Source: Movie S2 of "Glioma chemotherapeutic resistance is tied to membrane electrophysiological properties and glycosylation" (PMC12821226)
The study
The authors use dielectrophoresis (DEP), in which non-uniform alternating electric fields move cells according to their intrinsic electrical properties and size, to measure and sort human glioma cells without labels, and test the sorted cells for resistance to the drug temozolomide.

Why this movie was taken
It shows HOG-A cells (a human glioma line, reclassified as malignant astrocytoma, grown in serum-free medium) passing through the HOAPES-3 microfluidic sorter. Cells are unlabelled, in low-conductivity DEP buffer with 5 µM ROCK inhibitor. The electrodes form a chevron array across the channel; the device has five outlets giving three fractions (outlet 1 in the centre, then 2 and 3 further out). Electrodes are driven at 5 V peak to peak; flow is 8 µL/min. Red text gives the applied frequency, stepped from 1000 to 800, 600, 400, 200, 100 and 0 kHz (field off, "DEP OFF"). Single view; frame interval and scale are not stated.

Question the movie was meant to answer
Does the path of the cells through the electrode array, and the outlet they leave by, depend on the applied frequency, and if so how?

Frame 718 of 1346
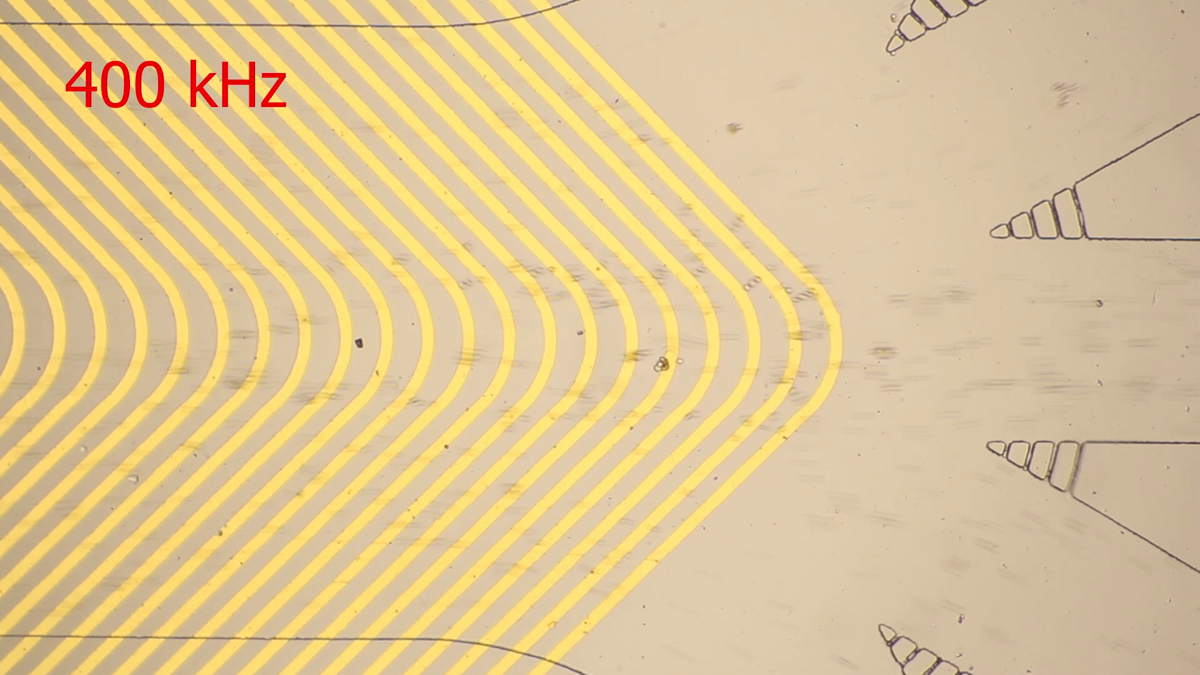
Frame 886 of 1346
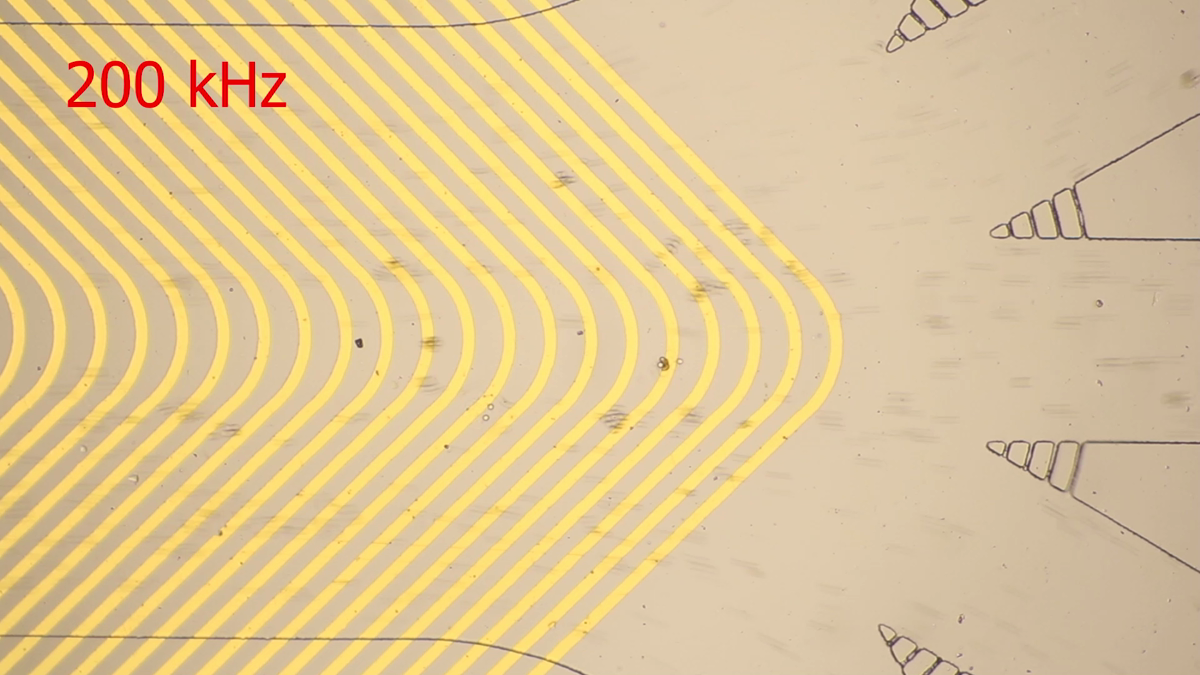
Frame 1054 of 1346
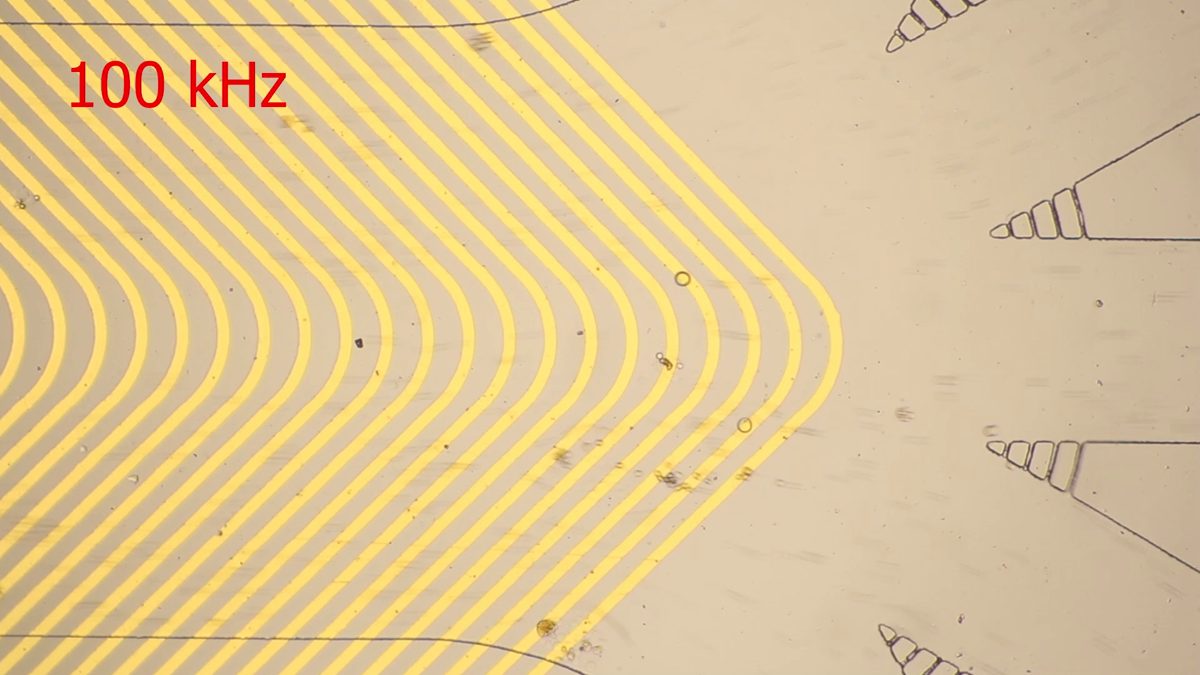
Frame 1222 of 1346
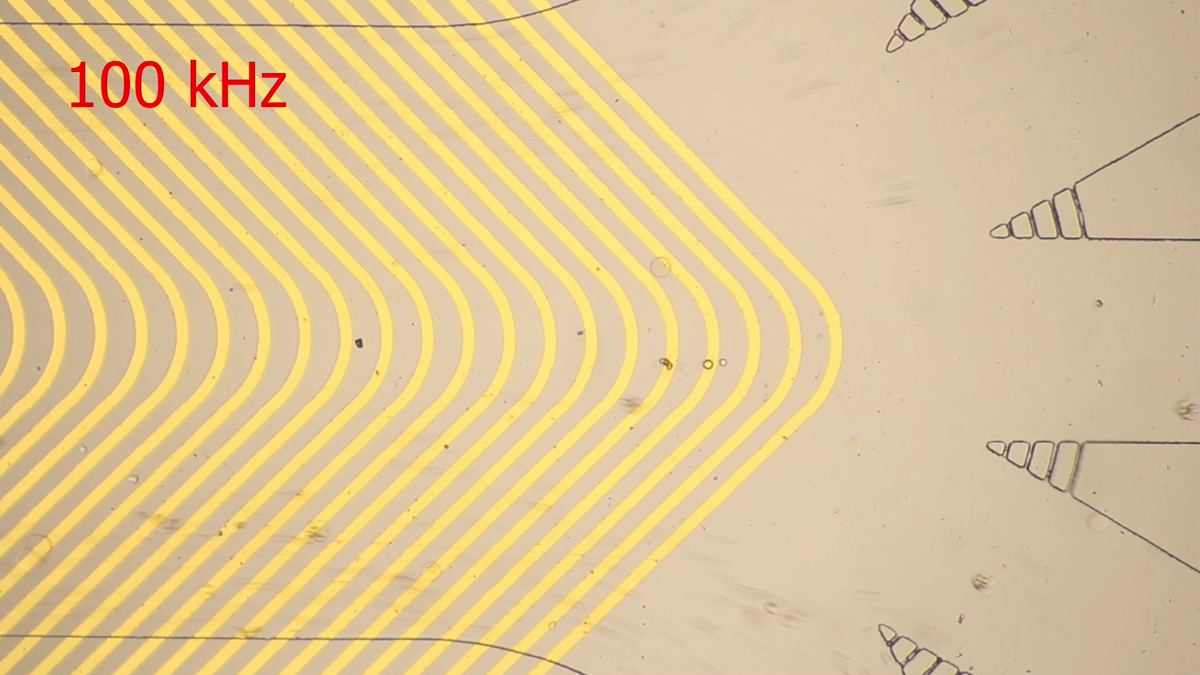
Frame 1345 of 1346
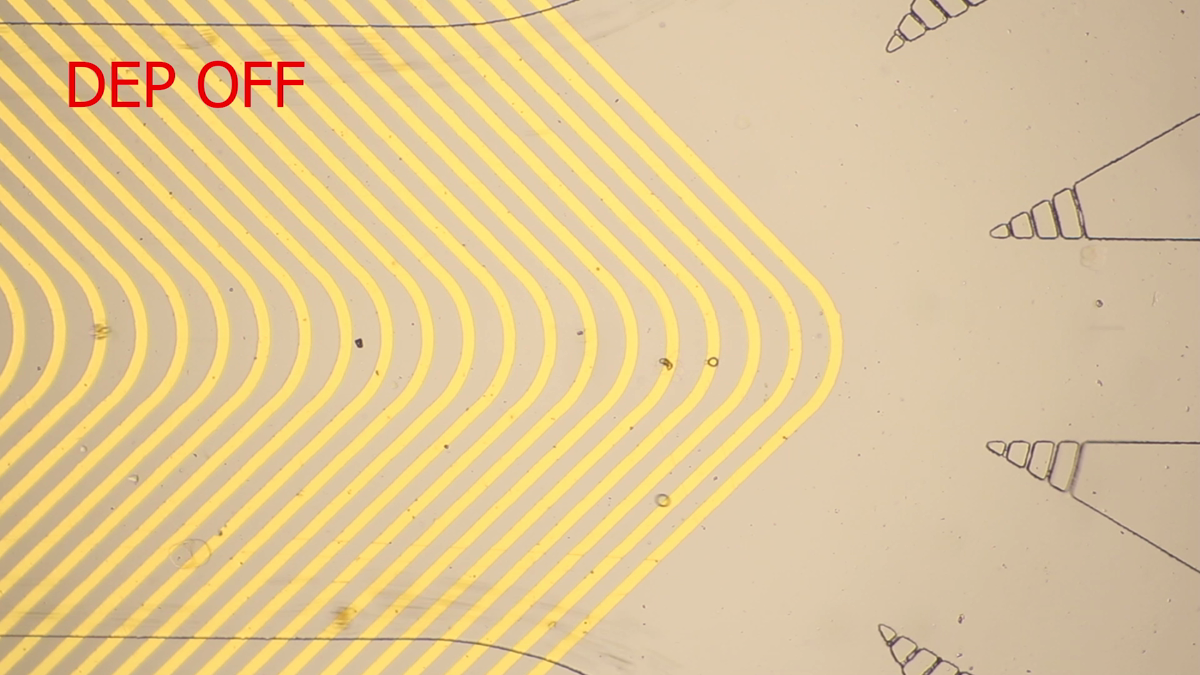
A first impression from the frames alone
Oversized bodies defocus and slow, and one stalls while out of focus, which suggests they rise to the ceiling. Seen: a sharp oversized body covers about five electrode spacings from 1114 to 1153, then only about three from 1153 to 1191. Its outline fades and thickens, and it stays blurred and slow to the end. A second, faint body advances from 1222 to 1268, then hardly moves from 1268 to 1345 with the field off, still blurred while the floor electrodes are sharp. Linking bodies between sparse frames is likely but not proven. Established: flow is slow near the ceiling as well as the floor, and objects away from the focal plane blur. Inference: once attraction fails, these bodies float up or are levitated by negative DEP. Stalling without a field favours ceiling contact, so buoyancy. A buoyant body that chains head to tail with cells at high frequency would be odd: an insulating gas bubble or oil drop should not polarize like a cell. A lipid-laden or vacuolated cell might do both.

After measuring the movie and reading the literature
Some oversized glioma cells swell into pale ghosts
The large bodies that seem to drift out of focus are not shown to float up; in 3 of 5 followed at 100 kHz they swelled and turned pale, as cells with leaky membranes would, but leakage and its cause were not tested.

What cannot be tested comes first: no dye shows whether membranes leaked, no focus sweep shows height, and frequencies always ran from high to low. What can be seen is as follows.

The slowing and the stall that the first reader reported are real. Body A slows from about 6 to 2.6 px/frame and moves at about 3 px/frame before and after the field is switched off. The faint body that stalls is a separate, two-lobed object, pale when it enters; it turns and then drifts only 5 px in the last 72 frames.

The supposed loss of focus is better described as swelling with fading. A's ring radius grows from 7.5 to 10 px and A later crumples; body B's grows from 5.5 to 9.5 px. A third, spanning the switch from 200 to 100 kHz, grows less and more noisily. In all, 3 of 5 oversized bodies tracked at 100 kHz did this, against 0 of 7 tracks at 1000-200 kHz, with none tracked at 400 and two cells counted on both sides. Two at 100 kHz stayed crisp, one of them for long enough to have changed.

A real focus change in Movie S1 provides a control. It altered one large body's radius by only 1 px in 7, but it did lower its contrast. Fading alone therefore proves nothing; the growth of A and B and the crumpling of A are what argue against defocus.

Permeabilization by the field is the likeliest cause (about 65%), since membrane voltage should rise about tenfold from 1000 to 100 kHz. But the estimate, 0.27 V, is low, and it does not favour large cells. Spontaneous damage in buffer is the main rival: about a fifth of HOG-A cells stain as dead after six hours in any medium tested with ROCK inhibitor or without buffer. Buoyancy is not needed; the stalled doublet may be stuck or wedged.

The paper does not show this in the parts I examined, including Figs 4, 6, S2 and S8. Its field-toxicity test used another line at 500 kHz, n=1, while three-fraction sorts ran at 50-100 kHz and 3.5 V. Rupture of cancer cells held by AC fields is known. What is left is a small new instance, worth a membrane dye and randomised frequencies.

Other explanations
1. Buoyant rise and defocus (first reader), as the main explanation: about 8%. For: slow, pale, floor sharp; fading can be defocus. Against: growth larger than the S1 defocus change, A's crumpling. Height is untested, so a ghost near the ceiling is not excluded.
2. Spontaneous death and swelling in sucrose buffer, or cells already damaged on loading: about 20%. For: sweep order confounded with time; Fig. S8A shows only about 80% HOG-A viability after 6 h even with ROCK inhibitor. Against: three bodies change in view at 100 kHz, 0 of 7 tracks elsewhere.
3. Negative-DEP levitation: about 2%. Against: A keeps its speed at switch-off; HOG-A spectra in Fig. S8G are positive at 100 kHz, crossing zero near 10-25 kHz. A permeabilized cell could differ.
4. Bubble or oil drop: under 1%. Against: septum in C, texture in B, crumpling of A.
5. Adhesion or wedging without buoyancy explains C's stall; not separated from ceiling contact.
6. Identity swap: rejected for A and B at 3-frame spacing. C is a new arrival.

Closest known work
Nearest opened: PMC11118139 (passages). MCF-7 cells held by positive DEP at 41 kHz deform and rupture above about 6.5 Vpp with a rise in grey value; it says poration can swell or rupture a cell. Same: AC field, DEP-held cancer cells, brightening. Left as new here: gradual swelling and paling of 3 of 5 oversized HOG-A bodies in a flow sorter at 5 Vpp, 100 kHz, cause untested.
PMC6853802 (opened): parent device; certain frequencies for over 5 min reduce viability, citing Lu et al. 2012 (not opened). No swelling in the passages read.
PMC6952456 (opened by passages): red-cell stress and deformation, 50 kHz-20 MHz at 3.5 Vpp; no ghosting in the passages read.
PMC6700080, PMC11763957, PMC3376563, PMC4029228: listings only, not opened.

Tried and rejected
Rim half-width as a defocus test: withdrawn; it also stays 1.5-2.0 px in real defocus. Field-dependent braking of A: speed unchanged at switch-off. Size selectivity: withdrawn as a claim; one stuck normal cell only, and theory gives near-equal voltages. First template seed for 100E failed, redone by ring fit. 200a fitted in one frame only. Jobs 1000a and 800a are the same body and are counted once. Stuck-cell coordinate was wrong in a check, redone in a check. Scripts in checks stopped on missing frames and were partly redone. The R 8.5-10.5 ring scan found none at 600-200 kHz; the looser scan in a check gave 757-1082 hits per segment, mostly not inspected, and was used only to find seeds. Speeds are in px/frame because frame interval is unknown.

